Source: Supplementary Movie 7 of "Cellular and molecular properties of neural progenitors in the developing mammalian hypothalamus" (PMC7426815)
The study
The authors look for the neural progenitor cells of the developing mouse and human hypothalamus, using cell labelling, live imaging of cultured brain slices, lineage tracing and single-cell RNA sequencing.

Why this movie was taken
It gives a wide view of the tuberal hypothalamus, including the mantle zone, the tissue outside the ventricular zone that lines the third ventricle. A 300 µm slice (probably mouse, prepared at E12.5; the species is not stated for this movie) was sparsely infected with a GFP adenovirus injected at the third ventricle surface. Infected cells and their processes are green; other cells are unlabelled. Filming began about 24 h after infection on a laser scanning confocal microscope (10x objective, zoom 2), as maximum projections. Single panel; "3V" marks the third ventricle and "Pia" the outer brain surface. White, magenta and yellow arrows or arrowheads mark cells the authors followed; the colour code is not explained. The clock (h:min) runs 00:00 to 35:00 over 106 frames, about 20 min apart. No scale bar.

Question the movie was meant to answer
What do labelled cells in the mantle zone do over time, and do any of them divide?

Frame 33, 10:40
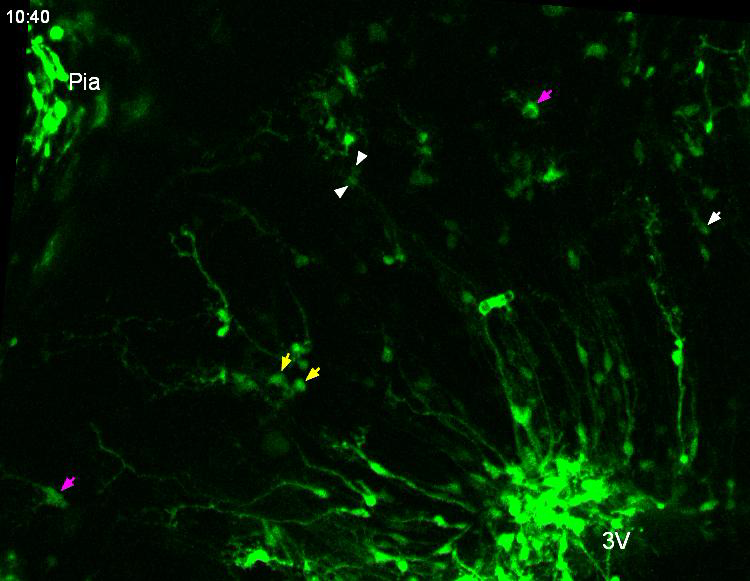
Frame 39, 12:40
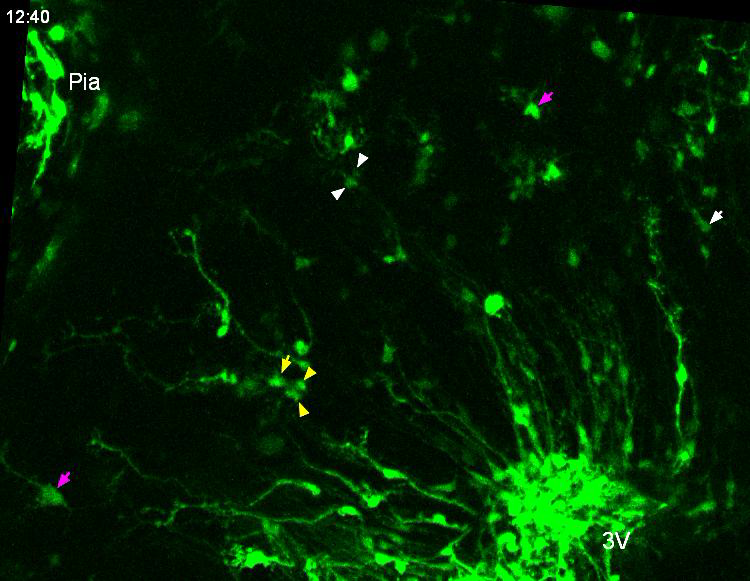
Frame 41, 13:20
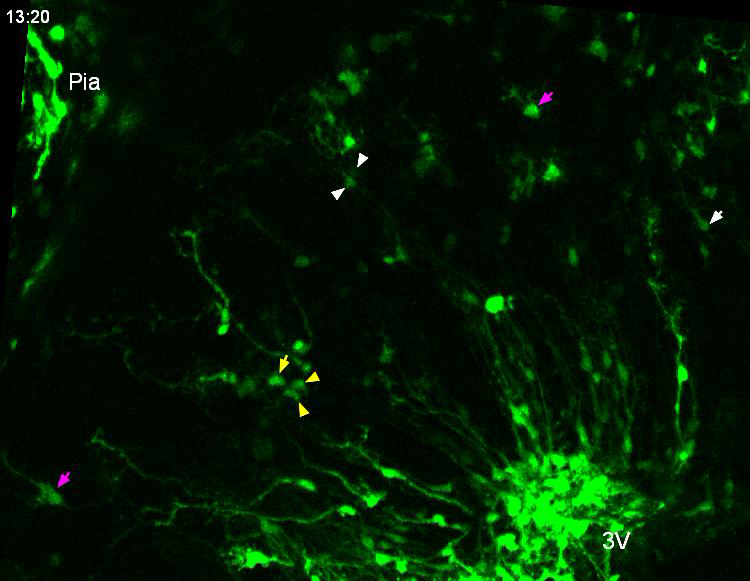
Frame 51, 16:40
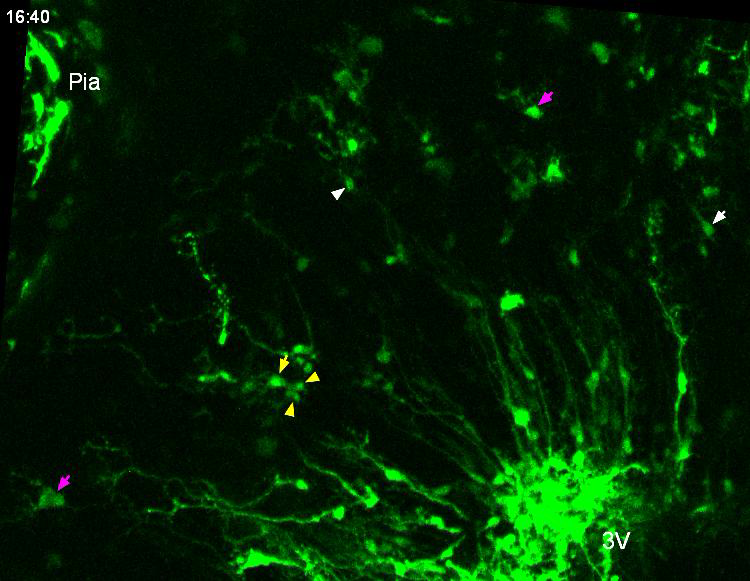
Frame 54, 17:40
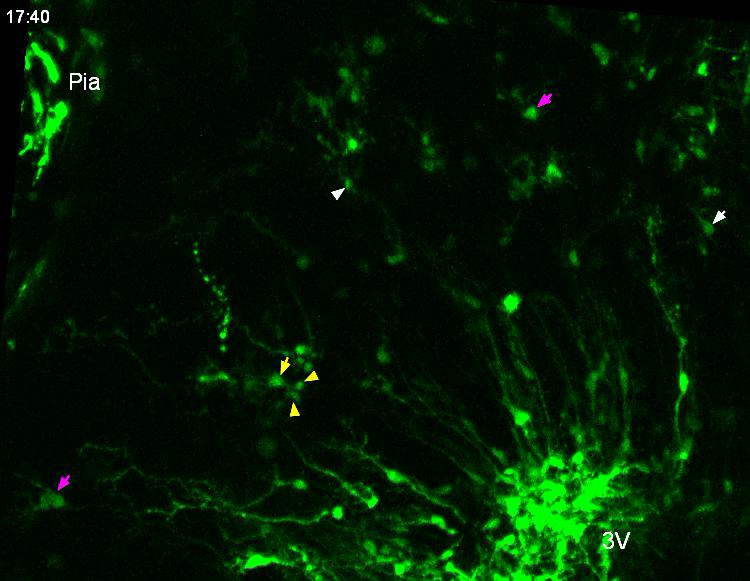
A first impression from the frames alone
One progenitor slides inward, loses its visible ventricular process, jumps outward and divides. Seen: the soma slides toward the ventricle at 09:20-12:40 and stays spindle-shaped for hours. Its ventricle-directed process shortens from view at 20:20-21:40. The soma then moves outward along its pia-directed process at 24:20-25:20, rounds by 25:40, is two bodies by 27:20, and these are separated by 28:00. Established: the final jump resembles mitotic somal translocation in cortical outer radial glia, which depends on myosin II and ROCK [PMC6710321]; cortical basal radial glia can lose the apical process [PMC5457141]. Inference: this may be the birth and first division of a hypothalamic outer-radial-glia-like cell. The early inward slide could be a nuclear movement toward the ventricle that stopped short, with the cell then delaminating and dividing elsewhere. That full order in one cell is the most unusual part.

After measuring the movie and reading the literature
Brain progenitor's inner fibre fades, then it divides
One hypothalamic cell slid inward along its own fibre, waited about half a day while the outermost visible part of that inner fibre disappeared, then jumped back out and split in two near where it began.

What is missing comes first. No test here can show that the inner process was attached at the ventricle, that it detached fully, or that the cell is radial glia: the film has one colour, is a maximum projection, and carries no junction, cell-cycle or fate marker. The count is one cell.

That cell is real. Its soma starts in the mantle, with a short branched outer end and a long process toward the ventricular cluster. Between 09:00 and 11:00 it slides inward about 25 um and stays near there for about 13 h. After 19:40 the distal process leaves view over one to two hours, while two fibre readouts elsewhere hold. From 24:20 to 25:20 the soma jumps outward about 26 um, rounds, and is two bodies by 27:00-28:00. It rounds about 7 um from its 09:00 position. Drift and repeated frames do not explain this.

Several measurements weaken the claim of process loss. Signal on the proximal track persists to frame 102. The visible front is not monotonic. The whole image had dimmed before frame 60. A thin thread links the dividing cell to a faint neighbour on the same track. So the distal part is gone from view; complete detachment is unproved.

The authors followed this cell. Supplementary Figure 2h shows it as hmRG number 4, 'classic MST', at 23:00, 25:20 and 31:00, after the distal process had vanished. The paper defines hmRG cells as having no apical process and derives them from ventricular divisions. A cell scored as hmRG thus carried a ventricle-directed process for some 20 h. Of the five marked hmRG cells, this is the only one with a readable history; two are too dim and two divide almost at once.

The full sequence appears in 0 of 5 other movies, which are short crops; Movie 4 clearly shows the jump and division. The nearest known case is Kawaue 2019, Type B: retraction, translocation, division, under Lzts1 overexpression, likened to some normal intermediate progenitors. A zebrafish progenitor also detaches before dividing. A review calls direct detachment as a source of outer radial glia unclear. What remains new is one hypothalamic cell with this order, preceded by an inward slide and a long wait.

The slide as an unfinished mitotic descent is not supported, because mitosis came about 13 h later. I put distal withdrawal before a normal translocation at about 60%, and direct conversion of a radial glial cell to hmRG at about 17%. Z-stacks with an apical junction reporter, then SOX2 and TBR2 staining, would decide.

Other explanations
(a) Process thinned, or left the imaged depth, but stayed attached; about 25%. For: projection, thread at frames 76-90, proximal signal 53-95 to frame 102. Against: outermost bin <=16 from frame 62 to the end; the thread ends at the faint neighbour and may be its leading process.
(b) The inner process belonged partly to the neighbour; about 10%. For: two branches merge at frames 42-64. Against: continuous with our soma at frames 1-28.
(c) Intermediate or subapical progenitor rather than hmRG; overlaps with the best explanation, about 40% within it. For: branched outer end at frames 1-28; some mouse intermediate progenitors behave this way. No marker decides.
(d) Inward slide as ordinary interphase wandering or soma repositioning, versus aborted descent (about 15%); not separable here.
(e) Two cells mistaken for one, or overlap mimicking division; <5%: continuous track, rounding, area rise then split.
(f) Cell death fragments; about 5%: bodies small (54 px at frame 84), dim late, with extra beads in the row. Against: both persist about 7 h, and beads were in the outer process before.
(g) Drift or splice; <2%.

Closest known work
PMC6592889, Kawaue 2019 (opened; nearest outside the source): Type B, apical process retracted, MST, division. Same order; differs in being Lzts1-overexpressing mouse cortex. 
PMC7426815 (opened; source): same cell, MST and division reported; earlier history not. 
PMC7892903, review (opened): some intermediate progenitors shed the apical process in G2, then MST and divide; unclear whether oRGs arise by direct detachment. 
PMC5356445, zebrafish (opened): one telencephalic progenitor detaches before a subapical division. 
PMC6710321, review (opened): some cortical basal radial glia have an apical process; MST depends on myosin II and ROCK. 
PMC5457141 (opened): basal radial glia lose apical processes; no such single-cell sequence in passages read. 
PMC9895379: title and opening only. 
Left as new: one hypothalamic cell without Lzts1 overexpression showing this order, preceded by an inward slide and a wait of about 13 h, behind a published 'classic MST' example.

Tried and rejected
Duplicate, drift and splice check: nothing found. Dimming as the whole cause of distal loss: rejected for frames 60-68, but it contributes before frame 60. Aborted nuclear descent: disfavoured by the 13 h wait. Replicates: the neighbour near (370,500) moves outward, rounds at frames 82-88, then elongates leaving a bead; no convincing division, not counted. Authors' cells 3 and 5 too dim. Front values after frame 67 not used as evidence because the neighbour lies there. Searches for apically directed translocation gave no direct match. Not run: a count of process loss in all traceable fibres as a base rate; call limit reached.

